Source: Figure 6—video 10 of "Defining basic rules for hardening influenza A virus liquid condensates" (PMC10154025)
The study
Influenza A infection forms cytosolic viral inclusions containing viral ribonucleoproteins (vRNPs). The authors change temperature, component concentration or vRNP interactions and test how the inclusions' material properties respond.

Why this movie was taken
It is the drug-treated half of a photobleaching pair; the companion movie lacks nucleozin. Live A549 cells (human lung line) were infected with PR8 virus and transfected with fluorescently tagged nucleoprotein (NP), a proxy for vRNPs. They received nocodazole, which depolymerises microtubules and limits inclusion movement, and nucleozin, a compound that binds NP and oligomerises it. A small region in the centre of an inclusion was bleached. One pseudo-coloured NP channel is shown; the caption lists GFP-NP and cherry-NP, the figure legend mCherry-NP, so which is displayed is unsure. The yellow box is not explained; it probably marks the targeted inclusion. One panel, 1 s per frame, printed clock 00:00 to 01:59 (read as min:s). Scale bar 10 µm.

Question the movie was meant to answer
After part of an inclusion is bleached in nucleozin-treated cells, does the NP signal inside it redistribute over two minutes or not?

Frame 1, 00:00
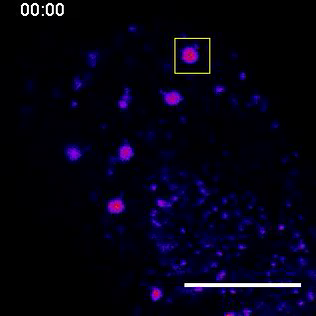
Influenza A copies its eight genome segments in the nucleus and exports each as a vRNP, an RNA coated with NP and carrying the polymerase. In other work, Rab11-positive membranes collect vRNPs in the cytosol into inclusions that behave like liquid condensates, fusing, splitting and exchanging material, and probably help the segments meet before packaging. Tagged NP stands in for vRNPs here, although NP not bound in vRNPs would also shine.

Nucleozin bridges NP molecules, so it should tie vRNPs to one another. Bleaching part of an inclusion tests this: if vRNPs still move inside, unbleached NP should mix into the dark zone; if they are locked together, the dark zone should persist. With nocodazole removing microtubule transport, the inclusions should stay put long enough to follow.

At this moment NP is already concentrated in several large inclusions, about 1–1.5 µm across, and many smaller puncta crowded in one part of the cell, with little signal between them. Several large inclusions carry small bumps or tails, perhaps smaller inclusions that touched without merging and rounding up, though one frame cannot show that. The boxed inclusion is brightest at its centre, with no bleached gap, so this looks like the pre-bleach state.

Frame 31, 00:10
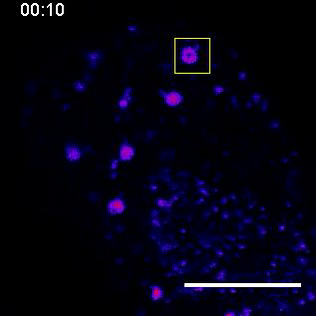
The bleach pulse has now hit the boxed inclusion, and its NP has not mixed back into the bleached spot. NP fills the centre through 00:04. By 00:05 the centre has lost about half its signal, and by 00:10 it is a dark core at about 60% of the closed NP ring around it. A core that is still dark about 5 s after bleaching is not yet a sign of hardening. In the untreated companion movie a bleached patch is also still plainly dark at this point, so the liquid and gel readings only separate later. The core deepens slightly until about 00:08, so the bleaching may have run a little beyond one pulse.

The inclusion's rim has dimmed by about a quarter too, while its nearest large neighbour has not changed. Laser spillover is the likely cause, though some exchange of bleached NP outward would look similar. One more distant inclusion loses about a fifth of its brightness in the same few seconds, so a small focus shift may contribute.

The large inclusions hold their places and keep their bumps and tails, which fits slow merging. Small puncta still shift by up to about 1 µm, so nocodazole has not stopped all movement.

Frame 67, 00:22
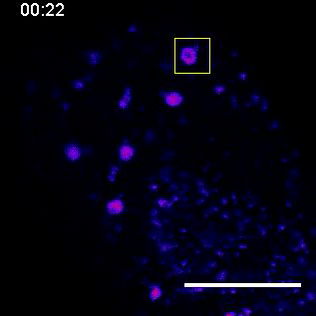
NP inside the boxed inclusion is still not mixing visibly, and this is now informative. About 17 s after bleaching the core remains at about 63% of the ring of unbleached NP, unchanged since 00:10. In the untreated companion movie, the bleached patch has lost roughly two thirds of its contrast by this clock time, so NP there crosses a similar distance in tens of seconds. The treated inclusion has barely started, as expected if nucleozin crosslinks most vRNPs into a network. The comparison is one inclusion against one, and the untreated patch lay nearer an edge of an inclusion that also changed shape. Since the core has not deepened further, any continued bleaching seems to have ended.

The other inclusions fit this stiffness. The elongated one keeps its tail, and a neighbouring pair of puncta shifts and reorients by about half a micron yet stays beaded without rounding into one.

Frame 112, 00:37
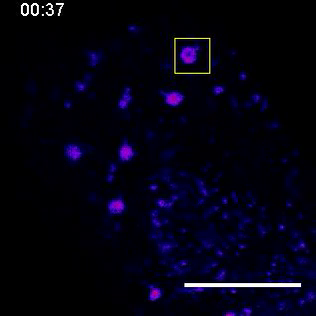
NP in the boxed inclusion stays locked in place. About 32 s after bleaching, the core is still dark inside its ring of NP, at about two thirds of the ring's brightness and hardly changed since 00:22. Over a few tenths of a micron, this persistence implies vRNP diffusion below roughly 0.001 µm²/s, more like a crosslinked gel than a liquid. In the untreated companion the bleached patch is almost level with its surroundings by this time. The ring does not brighten visibly either, so little unbleached NP seems to be arriving from outside, perhaps because few free vRNPs are available between inclusions.

Shapes tell the same story. The boxed inclusion keeps the small bump on its rim, and the elongated inclusion stays beaded rather than pulling into a sphere. The nearby pair of puncta loosens, its beads ending about 0.9 µm apart instead of fusing, so they were probably only touching or tethered. Small shifts continue, so whole puncta still jostle while NP inside the bleached inclusion barely rearranges.

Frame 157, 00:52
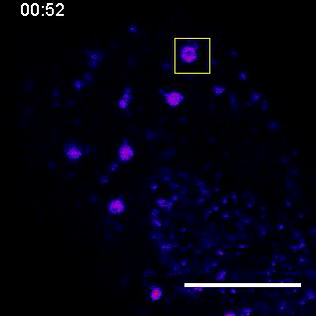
NP in the boxed inclusion is redistributing very slowly at most. The dark core persists inside its ring about 47 s after bleaching, but averaged over the last 15 s it has risen to about 72% of the ring, from about 66% in the 15 s before. The ring and most unbleached inclusions are fading together, more likely from repeated imaging than from NP leaving. Fading alone should dim core and ring in proportion, so the change hints at a slow creep of unbleached NP into the core, although a small focus shift could mimic it. Most vRNPs here still behave as if bound to one another, probably through nucleozin-bridged NP.

The nearby pair of puncta gives a second test. They draw together into one faint, blurred body from about 00:42 to 00:49, then separate again to roughly 1.4 µm apart by 00:52. Liquid droplets in real contact would tend to coalesce, so these probably met without merging, although they may only have overlapped or drifted out of focus. The large inclusions keep their places and their tails, so movement remains mostly that of whole small puncta.

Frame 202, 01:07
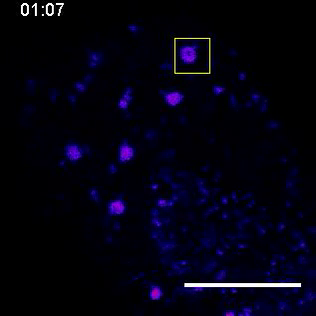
NP in the boxed inclusion remains largely held in place about 62 s after bleaching. The ring still encloses a dark core, clear at 01:02 and 01:04. Averaged over the interval, the core sits at about 74% of the ring, so most of the contrast made by the bleach survives a minute later. Single seconds flicker, and the shallower look at 01:07 is within that. A core that fills this slowly implies vRNP diffusion of only a few ten-thousandths of a µm²/s, as expected if nucleozin holds most vRNPs in a network.

The neighbouring pair of puncta has now parted, to about 2.7 µm, so any tether between them was weak or they had only passed close by. The departing punctum meets a fainter one; they are distinct at 00:59 and form one slightly elongated body by 01:04–01:07. This could be contact, overlap or fusion, so it doesn't yet show that small puncta can merge. Whole puncta therefore still travel without intact microtubules, perhaps by cytoplasmic jostling or actin, while the large inclusions hold their places and tails.

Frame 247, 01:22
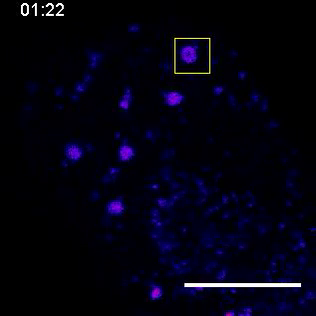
NP in the boxed inclusion has only partly mixed about 77 s after bleaching. The dark core is still seen inside its ring at 01:17 and 01:19. Averaged over the interval, it has reached about 79% of the ring, continuing the slow rise of the last half minute beneath the second-to-second flicker. Unbleached neighbours fade just as much without their centres gaining on their rims, so a slow leak of unbleached NP into the core is plausible. Its slowness fits vRNPs bound into a nucleozin-crosslinked network whose links let go occasionally.

The small puncta now help settle a question from the last note. The elongated body formed by 01:04–01:07 comes apart between 01:12 and 01:14, so its two members probably touched or overlapped without fusing, although fusion followed by fission isn't excluded. One of the separated puncta, probably the one that left the original pair, moves back toward its former partner. By 01:17–01:22 the two lie within about 1 µm, still distinguishable. Repeated meeting and parting suggests jostling or loose tethering without coalescence.

The large inclusions keep their places, and the elongated one its tail, so whole puncta remain more mobile than the NP inside the bleached inclusion.

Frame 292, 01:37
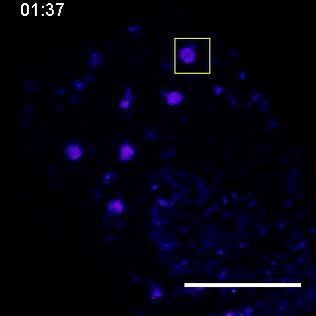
NP in the boxed inclusion is still unevenly spread about 92 s after bleaching. The core looks darker than its ring at 01:27, 01:29 and 01:34 and shallower at 01:32 and 01:37. Averaged over the interval it lies at about 80% of the ring, nearly the same as a quarter minute earlier, so any filling remains very slow. Nucleozin-bridged NP remains the likely reason, although vRNPs held on Rab11 membranes could also resist mixing, and this movie cannot separate the two.

The nearby pair of puncta draws together again. About 1 µm apart at 01:22, they form one compact, uneven body by 01:37 with two brighter spots roughly half a micron apart. They have not rounded up, so this looks like another contact or overlap, and their earlier partings make fusion doubtful.

The elongated inclusion still has a bright bead and a distinct tail. The lowermost large inclusion dims by 01:37, more likely by shifting out of focus than by losing NP.

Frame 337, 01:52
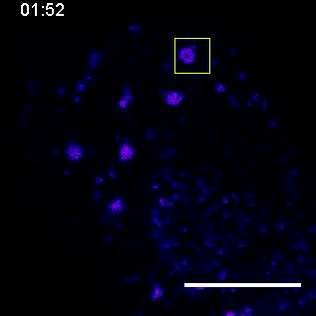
NP in the boxed inclusion still has not mixed evenly about 107 s after bleaching. A darker core shows inside its ring at 01:39, 01:44 and 01:49, and faintly at 01:52. On average the core is at about 82% of the ring, so roughly half of the contrast made by the bleach is now gone. That makes the half-time for mixing about 100 s, against about 15 s in the untreated companion. Nucleozin-bridged NP holding vRNPs in a gel-like network that exchanges slowly remains the best explanation.

The nearby pair of puncta parts once more. Its members form a curved, uneven body at 01:39, look almost like one spot at 01:42, show two beads again by 01:44, and lie about 1.2 µm apart at 01:52. This supports the earlier reading of contact or overlap without fusion, although brief fusion followed by splitting would look similar at this resolution.

The elongated inclusion shifts slightly but keeps its bead and tail, so it too shows no rounding, while the other large inclusions hold their places.

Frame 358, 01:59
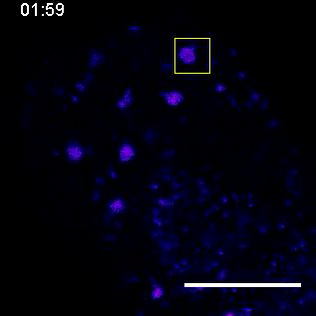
NP in the boxed inclusion ends the movie partly but not fully mixed, about 114 s after bleaching. The core averages about 87% of the ring over the last seconds. Single images barely show it, but averaged together they still give a fainter centre. The core's own signal has stayed nearly level after bleaching while the ring and most unbleached inclusions faded by about a third, so relative to fading the core has gained NP slowly. The inclusion's width has not changed, which argues against strong defocus, but a small focus shift could add to the effect. Vesicle-bound or crosslinked vRNPs that swap places only over a minute or two would behave this way, and the untreated companion's much faster filling points to nucleozin.

The neighbouring pair of puncta stays separate, about 1.1–1.4 µm apart, with no new contact. The lowermost large inclusion brightens again slightly, which supports its earlier dimming as a focus change. The elongated inclusion keeps its tail, although its bead dims, and the other large inclusions keep their places. None of them rounds up or fuses here.

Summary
Influenza vRNPs, reported here by tagged NP, gather in cytosolic inclusions that in other work behave like liquids and form with Rab11 membranes (PMC6456594). Nucleozin bridges NP molecules (PMC4939526) and so should tie vRNPs together. At 00:00 NP fills several large inclusions, about 1–1.5 µm across, and many crowded small puncta. The boxed inclusion's centre loses about half its signal at 00:05 and is a dark core inside an NP ring by 00:10. NP enters the core only slowly: it sits at about 63% of the ring around 00:11–00:22, 74% near 01:00 and 87% at the end, against slightly above 100% before bleaching. The ring and most unbleached inclusions fade by about a third meanwhile, but the neighbours' centres do not gain on their rims, so fading alone does not explain the change. The large inclusions hold their places and mostly keep their bumps or tails, while small puncta still jostle, meet and part. This is the behaviour expected if vRNPs form a crosslinked, gel-like network that exchanges slowly.

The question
NP does not redistribute quickly; it redistributes slowly and incompletely. Over the first half minute the core barely changes, and about half of the bleach contrast is gone only after about 100 s. In the untreated companion movie half is gone about 15 s after bleaching and almost all within a minute. That contrast supports nucleozin as the cause of the slowness. It rests on one inclusion per condition, the untreated patch lay nearer an edge of an inclusion that also changed shape, and a small focus shift could contribute to the late filling here. The first few seconds are not diagnostic, since the untreated patch is dark then too. More inclusions, bleached with the same geometry and imaged in depth, would firm up the rates.

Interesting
1. Small puncta meet and part without lasting fusion. A neighbouring pair closes up at 00:42–00:49, parts by 00:52, closes again by 01:37 and lies about 1.2 µm apart at 01:52. Hardened surfaces or loose membrane tethers could explain this, but nocodazole alone strongly reduces inclusion fusion and fission in other work (PMC6456594), and two bodies in the untreated companion also touch without rounding up. Confidence that nucleozin is responsible is therefore low. Fast volumetric imaging with a Rab11 marker, with and without each drug, would test it.

2. The elongated inclusion keeps its tail from 00:00 to 01:59. It may be inclusions stuck together that cannot relax into a sphere. The persistence is fairly certain, the cause is not, since membranes could also hold the shape. Electron microscopy, or drug washout while watching for rounding, would help.

3. Small puncta shift by a micron or more despite nocodazole. Cytoplasmic jostling, sliding along or with the endoplasmic reticulum, actin or surviving microtubules could move them; depolymerising actin did not change fusion or fission in other work (PMC6456594), which makes actin less likely. The motion is clear, its source a guess. Tracking with microtubules and reticulum labelled, then inhibiting actin, would discriminate.

